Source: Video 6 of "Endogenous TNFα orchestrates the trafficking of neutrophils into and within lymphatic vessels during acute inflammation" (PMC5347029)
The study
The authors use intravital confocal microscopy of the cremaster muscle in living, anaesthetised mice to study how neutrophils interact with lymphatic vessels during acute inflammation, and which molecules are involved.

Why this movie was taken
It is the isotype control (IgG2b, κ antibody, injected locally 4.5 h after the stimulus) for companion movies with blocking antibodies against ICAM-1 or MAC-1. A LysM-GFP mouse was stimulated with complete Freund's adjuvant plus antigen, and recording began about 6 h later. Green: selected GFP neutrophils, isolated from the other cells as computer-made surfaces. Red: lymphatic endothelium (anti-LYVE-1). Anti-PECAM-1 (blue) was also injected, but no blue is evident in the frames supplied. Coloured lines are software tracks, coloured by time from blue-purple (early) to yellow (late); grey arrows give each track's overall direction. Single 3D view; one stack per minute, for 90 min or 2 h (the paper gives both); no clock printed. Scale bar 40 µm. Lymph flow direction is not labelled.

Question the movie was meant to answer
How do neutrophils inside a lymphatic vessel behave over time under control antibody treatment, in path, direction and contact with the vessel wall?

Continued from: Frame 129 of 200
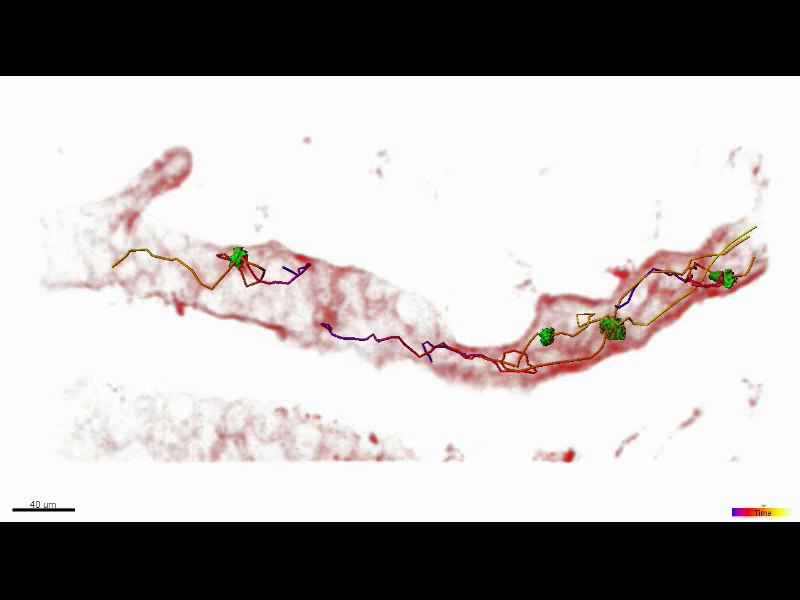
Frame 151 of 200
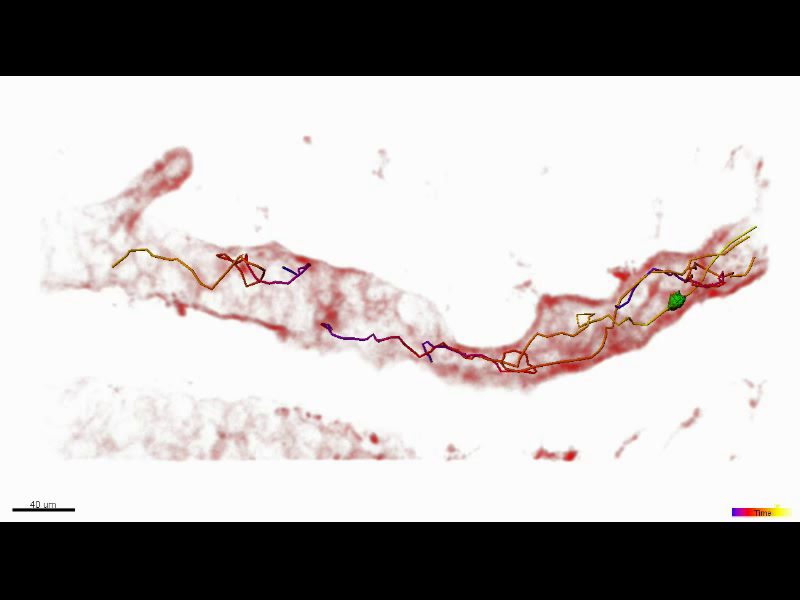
The neutrophils shift from searching to directed crawling, but not all toward the same end of the lymphatic. Over roughly 21–28 min, the cell in the wide part stops looping and travels about 90 µm away from the bend, crossing the vessel and turning toward the side branch at some 6–8 µm/min, about twice its earlier pace. The leading cell covers a similar distance at similar speed in the opposite direction, partly retracing the route the far-limb cell took earlier. A shared preference for adhesive wall or a local cue could explain that, or mere chance. The trailing cell makes a small loop, lingers, then speeds up along a different route.

Such opposed paths argue further against lymph flow alone setting direction. The far-limb and leading cells disappear near the imaged edge, so they probably crawl out of view; the wide-part cell is lost inside the field, where leaving the imaged depth, tracking failure or release into lymph are all possible. The leading cell's larger outline soon shrinks, so lasting spreading is unlikely.

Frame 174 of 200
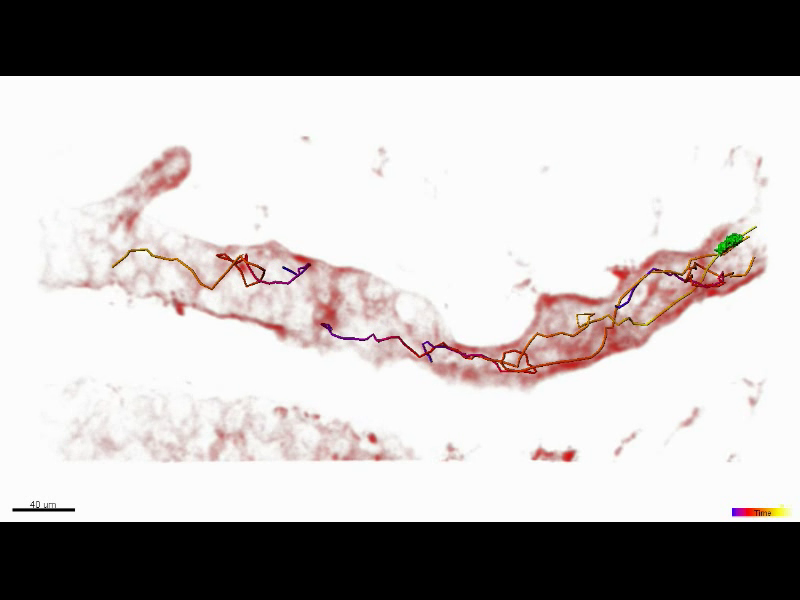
The trailing neutrophil ends its search with a fast, nearly straight run along the lymphatic. It covers about 70 µm in roughly 8–11 min, or 6–9 µm/min, crossing the far limb without looping before it disappears near the imaged edge. It then reappears slightly back along its own track. The time cursor sits only a little beyond its position in the previous frame, so this is most likely a replay of a moment in the run, not a reversal or a new arrival.

There the cell is stretched to about 22 µm along its direction of travel, as expected of a polarised crawling cell. Its net path of about 285 µm averages only around 3 µm/min, so loops and pauses earlier held it back.

Three of the four cells have now left by the same end, two along nearly parallel lines. A weak lymph-flow cue or an adhesive or chemical cue on the wall could bias them that way, but with four cells and unmarked flow this cannot be settled.

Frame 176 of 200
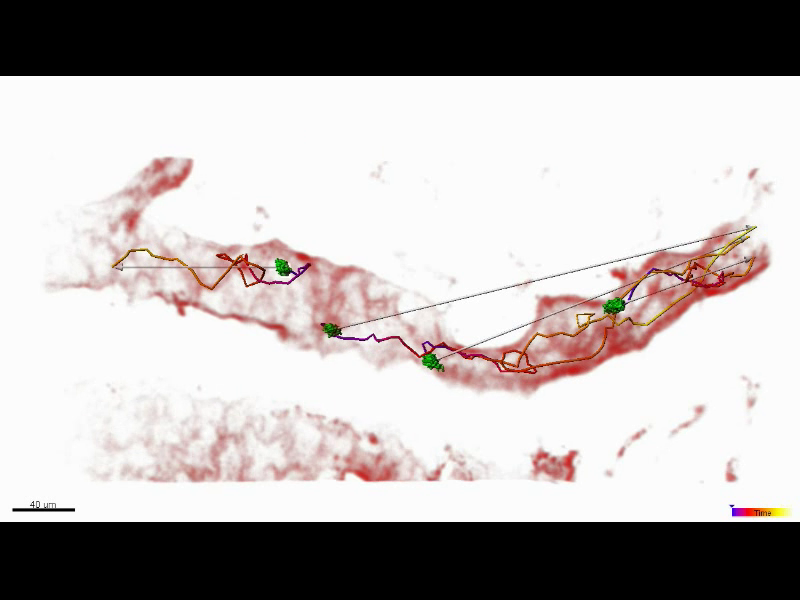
No biological time passes here: the time cursor is back at the start and the four neutrophils sit at their first tracked positions, so they have not returned or newly entered. The added arrows separate net progress from wandering. Net displacement is roughly 280 µm for the trailing cell, 215 µm for the leading cell and 90 µm for the far-limb cell, all toward the same end. The wide-part cell goes about 105 µm the other way, along a looping path perhaps twice as long or more.

The trailing and wide-part cells begin only about 50 µm apart, yet finish at opposite ends, so a single lymph stream carrying both is unlikely. Crawling, with each cell responding to its own adhesive or chemical surroundings, fits better. The arrows cut across tissue outside the bend, whereas the neutrophils' tracks follow the lymphatic, suggesting that the wall guides or confines them. With three tracks ending near the imaged edge, true travel may be longer. The arrows mark cell displacement, not lymph flow.

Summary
Six hours after adjuvant plus antigen, neutrophils explore inflamed muscle and use a lymphatic as a likely exit route. On the first pass, LysM-GFP cells migrated among capillaries and touched the lymphatic reversibly. One possible entry was seen, but crossing was not proven. The replay showed about a dozen neutrophils at or below the nearer wall, spread along the vessel, when imaging began (frames 64–70).

By the time cursor, assuming 90–120 min in all, the four selected cells paused and backtracked over the first 13–17 min, and three had looped by 34–45 min. Directed crawling began in some cells by 47–63 min; over the next 12–17 min the leading and wide-part cells moved apart at about 6–8 µm/min. The trailing cell ran last. Three cells ended near one imaged edge; the fourth went the other way. The lymphatic kept its course and width. In other work, β2 integrins binding endothelial ICAM-1 give dendritic cells traction for such crawling [PMC6426755].

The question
Under control antibody, neutrophils within the lymphatic outline move individually, at roughly 2–9 µm/min, with pauses, loops and reversals before straighter runs. Frames 92–174 show the paths; frame 176 shows net displacements of about 280, 215 and 90 µm one way and 105 µm the other. Neighbours moving in opposite directions (frame 114) make passive drift in one lymph stream unlikely, though flow could bias direction.

The movie answers partly: clearly for path and direction of these four selected cells, but not for wall contact, which one projection cannot resolve. By comparison, the few selected cells in the ICAM-1 and MAC-1 blocking movies end within about 50 µm of where they began. That fits a need for this adhesion, but so few selected cells cannot establish it.

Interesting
Searching gave way to faster, straighter crawling in three cells during the second half (frames 128–174), with path speeds rising from about 3 to 5–8 µm/min. Neutrophils in the surrounding tissue also changed place more between images from about the same time (after frame 34), so a tissue-wide cause such as chemokine, temperature or cell state is possible. The change follows a disturbed scan and depth shift, however, so altered acquisition is not excluded and confidence in a biological cause is low. Tracking all cells at fixed depth and interval while measuring flow with tracer beads, then blocking chemokine receptors, would test this.

A LYVE-1-poor patch stayed in place while neutrophils visited it repeatedly (frames 24–63). It could be a thin entry site, but similar pale areas elsewhere and the absence of proven crossing keep confidence low. High-resolution cross-sections with junction and basement-membrane staining, plus crossing counts against random wall positions, would help.

Stationary bodies with LYVE-1 and PECAM-1 signal, and an elongated GFP-positive cell that neutrophils pressed against (frames 24–63), may be resident macrophages that guide neutrophils. Confidence is moderate for macrophages, low for guidance. Macrophage-marker staining and local depletion would test both.

